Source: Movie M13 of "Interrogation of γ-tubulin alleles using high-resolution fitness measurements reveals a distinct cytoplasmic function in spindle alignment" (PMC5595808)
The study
The authors compare mutations of γ-tubulin that mimic phosphorylation, using genetic interaction screens in Saccharomyces cerevisiae and live imaging of the spindle in single cells.

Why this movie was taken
Movies M10 to M15 show representative pre-anaphase (metaphase) cells, wild-type or carrying the γ-tubulin mutation Y362E. The caption gives no genotype; from the order of the files, M13 is probably a Y362E cell, but this is unsure. Venus-Tub1 (α-tubulin, green) marks microtubules, both those of the spindle and the astral (cytoplasmic) ones; Spc42-Cerulean (red) marks the spindle pole bodies. Single panel, spinning-disk confocal, probably a maximum projection of a Z-stack. Living cells at 25 °C; 61 frames, 5 s apart, 5 min in total. The pole marker was recorded only every 10 s, so red may not be updated in every frame. No scale bar or clock; metaphase spindles here are defined as having poles 0.8 to 2 µm apart.

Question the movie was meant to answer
How many astral microtubules are seen at each spindle pole, and how do they and the spindle behave over time?

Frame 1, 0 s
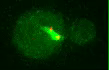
This budding yeast cell is holding a short bipolar spindle in the mother, next to the neck, before anaphase. The two poles, marked by Spc42-Cerulean, lie at either end of a dense bar of Venus-Tub1, and neither has entered the bud.

Yeast mitosis is closed: each spindle pole body is embedded in the nuclear envelope, and γ-tubulin complexes on both its faces nucleate microtubules. Those on the nuclear side attach to kinetochores or overlap with microtubules from the other pole, while those on the cytoplasmic side become the few astral microtubules. In earlier work, Kar9 guides astral microtubules along actin cables with myosin, and dynein pulls on them from the cortex, so one pole faces the bud and the other the mother. Y362E puts a negative charge on γ-tubulin; the movie asks whether this alters astral number and behaviour, though this cell's genotype is not certain.

The spindle tilts obliquely to the mother–bud axis, with one pole close to the neck. A fainter tapering extension beyond the far pole is probably an astral microtubule or small bundle reaching into the mother. The neck-side pole has only a short, dim stub, and no microtubule is visible in the bud. Diffuse signal in both compartments is mostly unpolymerised tubulin.

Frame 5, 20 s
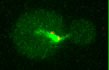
The astral microtubules are remodelling within seconds while the spindle stays in the mother. From the neck-side pole, a microtubule or small bundle lengthens from a stub until it crosses the neck to the edge of the bud, probably by plus-end polymerisation. In other work, such a microtubule lets Kar9–myosin or cortical dynein act on the bud-side pole, but that pole has not entered the bud.

This pole also carries a second short arm pointing back into the mother, distinct by 15 s and indistinct by 20 s, having shortened or swung against the spindle. The far pole's extension forks at 15 s, then appears as one longer, faint strand. Each pole therefore had at least two astral elements at once, so the first note undercounted them and probably included the second arm in the spindle bar.

The spindle turns slightly toward the mother–bud axis by 10 s. Its later modest shortening could be tilt in the projection.

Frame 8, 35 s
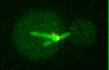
The cell is keeping at least three astral microtubules or bundles at once, while the spindle becomes more compact. The arm pointing back into the mother from near the neck-side pole reappears by 25 s and reaches farther by 35 s. It reappears at a good fraction of a spindle length within 5 s, faster than typical yeast plus-end growth, so it had probably swung against the spindle at 20 s rather than depolymerised. Its dimmer base at 35 s could mean it is tilting out of focus or detaching.

The long strand in the mother straightens, brightens and extends modestly, consistent with polymerisation. It appears to run just beside the far Spc42 spot into the spindle bar, but a small fixed shift between the two channels would close that gap, so the far pole remains its likeliest base. The neck-crossing microtubule persists with a tip that only fluctuates, and it has not drawn its pole into the bud.

The poles come closer in projection by 30 s, by roughly a quarter, with little change in angle. This may be real metaphase shortening or tilt in depth.

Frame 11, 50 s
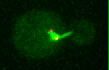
The cell has gone from at least three visible astral arms to one dominant arm, the one crossing the neck. Both arms in the mother persist to 40 s. By 45 s the long strand has lost over a third of its Venus-Tub1 signal along its shaft and its tip has drawn back slightly, while the second arm is almost as bright as before. By 50 s both are nearly gone, leaving a stub beside the far pole and, at most, a faint trace of the other arm. The long strand was over two spindle lengths, whereas yeast microtubules typically shorten by only a few micrometres per minute, so catastrophe and tip shrinkage alone are too slow. More likely, the arms swung or tilted out of the imaged depth; severing or detachment is possible. The second arm's base was continuous again at 40 s, which weakens the earlier detachment idea.

The neck-crossing microtubule brightens, straightens and extends slightly toward the bud. Meanwhile the spindle turns nearer the mother–bud axis at 40 s, then swings well away from it by 50 s as its poles separate again in projection, making the earlier shortening reversible, or a matter of tilt. Neither pole enters the bud, so this arm is not yet aligning the spindle.

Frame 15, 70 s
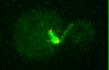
The microtubule that crosses the neck grows, then sweeps sideways along the near edge of the bud. It lengthens by about a quarter to a third by 60 s, as expected from plus-end polymerisation, then keeps roughly that length while its tip swings to one flank and its shaft bows by 70 s. Bending suggests a sideways load, perhaps from a motor-held tip moving along the cortex or from growth against it. Its shaft loses about half its Venus-Tub1 signal by 65 s, whereas the cytoplasm fades by only about a fifth over the interval, so bleaching alone is not enough; loss of a bundled partner or tilt out of focus could account for the rest.

The far pole stays nearly still while the neck-side pole shifts sideways, away from the swinging tip, so the poles separate by more than a third in projection with little net change in angle. A net pull on this microtubule should draw its pole toward the bud, so pushing fits better, although spindle lengthening or levelling in depth could also explain it.

A short, faint arm points into the mother again at 70 s, from near the neck-side pole.

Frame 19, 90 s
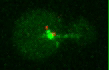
The neck-crossing microtubule is released from its bend and pivots into the bud, but it still does not pull the spindle there. It straightens and extends by 75 s, then sweeps across the bud, fastest before 80 s, and settles along the mother–bud axis at roughly constant length. Straightening suggests the sideways load was lost, perhaps as the tip slipped from the cortex or a motor let go. The sweep is mostly rotation about the pole, which a motor carrying the tip or simple swivelling could produce; in other work, such pivoting is largely driven by the Kar9 pathway (PMC3983083).

Meanwhile the spindle retreats from the neck, and its poles close by about a quarter in projection. With no net bud-ward pull, traction from a mother-side arm could explain the retreat; pushing remains possible if the tip touches cortex above or below. The pole axis also turns by roughly 15° toward the mother–bud axis by 90 s, a rotation seen between the Spc42 spots themselves and so independent of their slight misregistration with Venus-Tub1.

Short mother-side arms reappear in changing directions. A separate rod near the neck at 90 s may be a detached microtubule or one whose base is out of focus.

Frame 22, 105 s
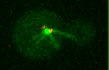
The cell now shows its fullest astral array so far, at least four arms, as the spindle moves away from them. The rod near the neck gains a faint link to the spindle by 95 s and forms a continuous arm by 105 s, so it was probably not detached, as the last note allowed. The mother-side arm resolves into two by 100 s. The bud-crossing and neck-flank arms seem to leave near the neck-side pole, but the two in the mother converge on the tubulin mass and cannot be assigned.

The neck-flank arm's tip stays near the mother cortex while the spindle shifts toward the opposite flank, so the arm lengthens by roughly 30–40%. Plus-end growth against the cortex could push the spindle this way; a dynein pull should do the opposite. The bud arm pivots at nearly constant length.

The spindle bar compacts into a rounder mass, while the Spc42 spots have closed by about a fifth and their axis has swung further toward the mother–bud axis by 100 s, when they were last updated. Tilt in depth is likelier than true shortening, though the pole marker lags Venus-Tub1.

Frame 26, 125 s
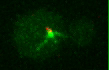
The bud-crossing microtubule withdraws from the bud as the spindle first retreats a little farther from the neck, and the spindle then moves back. By 110 s the tubulin mass and the neck-side pole have shifted deeper into the mother with the arm still attached, which accounts for roughly a third of the tip's withdrawal to the neck by 115 s. The rest is shortening, as expected for catastrophe and plus-end shrinkage. From 115 to 125 s the tip stays near the neck as the spindle approaches, leaving the arm a little over half its length at 105 s. This is the first spindle movement here that fits cortical pulling on a shrinking microtubule, known in other work as capture-shrinkage (PMC6080947); photobleaching or tilt could exaggerate the shortening.

Only one mother-side arm stays clear. It pivots and lengthens by roughly a fifth, so pushing from its tip could contribute, although contact with the cortex is not visible. The neck-flank arm lasts until 120 s, then abruptly becomes a short stub, probably partly by leaving focus.

The updated Spc42 spots are about 40% closer by 110 s and half as far apart by 120 s, while the tubulin mass remains compact, supporting a spindle tilted in depth.

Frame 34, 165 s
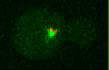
The cell loses its last long astral microtubules and is left with a compact spindle near the neck carrying only faint stubs. The mother-side arm first grows by roughly a quarter until 140 s, then shortens, slightly at 145 s and steeply at 150 to 160 s, while its base stays attached, and is only a trace by 165 s. This tip-first, progressive retreat is the clearest catastrophe and plus-end shrinkage here, unlike the whole-arm loss at 45–50 s. The last drop may include tilt out of focus.

Apart from a small, brief shift at 150 s, the spindle does not follow the retreating tip into the mother, so the tip was probably free rather than captured at the cortex. The Spc42 spots move toward the neck mainly before 140 s, while the mother arm grows and the bud-ward arm is short, which suits either mother-side pushing or bud-side pulling; afterwards they barely advance. The bud-ward arm fluctuates at the neck, then fades.

The poles reopen modestly, by about a third, and turn only slightly, so their earlier approach was reversible. They lie to one side of the tubulin mass, but in the same direction as before, so a channel shift explains this better than displaced poles.

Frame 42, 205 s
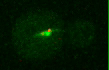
The spindle reopens, retreats from the neck and swivels, and astral arms reappear on opposite sides. The Spc42 spots separate by roughly half in projection, mostly by 180 s. The rounded tubulin mass then becomes a bar between the poles, so levelling out of a tilt in depth explains this better than anaphase elongation and supports the earlier tilt reading.

The pole axis turns by about 50°, fastest between 190 and 200 s, passing through the mother–bud axis and stopping tilted the other way. This looks like free swivelling rather than stable capture.

A faint arm beside the far pole appears by 185 s and forms a clear taper into the mother by 205 s. On the other side, stubs at 190 s give way to a thin strand reaching the neck at 205 s. Renewed growth or return to focus could produce both arms. The retreat starts before either arm is clear and no cortical contact is visible, so dynein pulling through a dim mother-side microtubule is only a guess.

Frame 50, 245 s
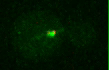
The spindle is moving back to the neck, rocking as it goes, with at least one astral arm on each side. The neck-side pole advances mainly until 230 s while the bud-ward arm, clear by 225 s, keeps roughly constant length and its tip reaches just past the neck. A tip that moves on with its pole fits motor-driven sliding along the bud cortex or actin better than capture-shrinkage, although mother-side pushing remains possible. The arm's abrupt loss of over a third of its length at 245 s brings no further advance and is probably partly loss of focus.

The mother-side array is at its fullest at 230 s, when a second short arm leaves near the dense tubulin lobe. It is gone by 240 s, and the longer arm fades to a faint strand.

The poles open to 230 s, the tubulin briefly forming two unequal lobes, then close by about 40% as it becomes compact again. This reversal argues against anaphase onset; tilt or metaphase length fluctuation could explain it.

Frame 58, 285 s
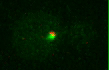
The spindle appears to turn nearly end-on, while its astral array thins to faint, transient arms. The Spc42 spots are slightly farther apart at 250 s, then halve their separation and merge into one barely resolved cluster by 260 s while the tubulin bar rounds up. Such a fast collapse fits swinging in depth better than true shortening, as before. With the poles this close, arms can no longer be assigned to a pole.

The bud-ward arm almost disappears at 255 s, returns as a faint strand reaching the neck at 260 s, and is then at most a stub, so part of its loss is probably focus; the spindle makes no further advance. The old mother-side strand is gone by 255 s. A new arm appears obliquely toward one mother flank at 265 s, is clearest at 270 s and is gone by 280 s. The tubulin mass then shifts toward that flank by about half its width. Capture-shrinkage could explain this, but no cortical contact is visible; a short taper at 285 s could be regrowth or the tilted spindle. Bleaching may hide dim microtubules. The cell shows no anaphase elongation.

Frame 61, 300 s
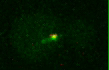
The spindle ends the movie with a renewed mother-side astral arm and still shows no anaphase. The short taper at 285 s is faint and diffuse at 290 s, clear at 295 s and longer by 300 s, so it was more likely an astral microtubule or bundle than the tilted spindle. Plus-end growth or return to focus could explain this. The arm ends in a rounded, brighter tip with no Spc42, so it is probably not a pole; a tip curling or turning in depth would concentrate Venus-Tub1 there in projection.

Meanwhile the tubulin mass drifts toward the neck by about a third of its width, as the arm's visible tip moves the other way. Mother-side pushing would fit if the tip touches cortex above or below, but a bud-ward stub, faint at best, could also pull. The Spc42 spots stay as close together as at 285 s, while their common axis swings back to lie along the mother–bud axis, so the spindle probably remains steeply tilted in depth. Over five minutes, this cell maintains no stable astral number or spindle orientation.

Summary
A budding yeast cell positions its metaphase spindle with a few astral microtubules, which grow from the cytoplasmic faces of the spindle pole bodies and can push or, through motors known from other work, pull at the cortex. This cell keeps its spindle in the mother near the neck for five minutes and never enters anaphase. By 20 s an astral microtubule or bundle crosses the neck, and it dominates at 50 s after the mother-side arms disappear. It bows by 70 s, then pivots into the bud, yet the spindle retreats until 110 s. At 105 s at least four arms are visible. The bud arm shortens by 125 s as the spindle returns toward the neck. The last long mother-side arm shrinks from its tip at 145–160 s. The spindle swivels by about 50° and reopens by 205 s, moves back toward the neck, probably tilts nearly end-on at 260 s and stays so, and has regrown or refocused a mother-side arm by 300 s.

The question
Partly answered. The cell's visible astral array ranges from faint stubs (165 s) to at least four arms (105 s), commonly one to three. Per-pole counts are firmest early: the neck-side pole carries about two arms at 15–40 s, and the far pole probably one or two. Later, tilt brings the poles too close to assign arms, especially at 105 and 260–300 s, and a small shift between the Spc42 and Venus channels adds doubt. Arms grow, shorten, bend and pivot within seconds, and the spindle drifts and rotates without stable alignment. Bleaching, focus and bundling make counts uncertain. In companion movies M10, M11 and M14, also without stated genotype, the poles stay resolved throughout, but M14 starts with several arms and the M11 spindle swivels about as widely, so neither feature alone marks this cell out. Back-and-forth spindle movement before anaphase is also normal in wild-type yeast (PMC2958848). One cell of uncertain genotype cannot show whether Y362E causes any of this.

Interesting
First, a bud-reaching microtubule persists for about 100 s without drawing its pole through the neck, and the spindle even retreats (75–110 s). Pulling may be weak, or outweighed by pushing; in other work, a microtubule inside the bud needs time to find a cortical anchor before it pulls, and pivoting shortens that time (PMC3983083). The mismatch is fairly certain, its cause is not. Dynein and Kar9 mutants, with labelled cortex and plus ends, would test this.

Second, the neck-side pole sends arms toward both bud and mother at 15–40 s. Weak Kar9 guidance or cytoplasmic nucleation from varied sites might explain this, although most wild-type spindles are imperfectly aligned even when Kar9 sits on one pole (PMC7895971). I am moderately sure of the geometry; Kar9 and plus-end imaging, then electron tomography, could test it.

Third, the neck-flank arm at 105 s and the mother-side arm at 300 s end in broad or rounded tips. Tips could be splaying, curling or turning in depth, or moving during the Z-stack. I am confident only of the shape in projection. Faster volumetric imaging with a plus-end marker would distinguish these.

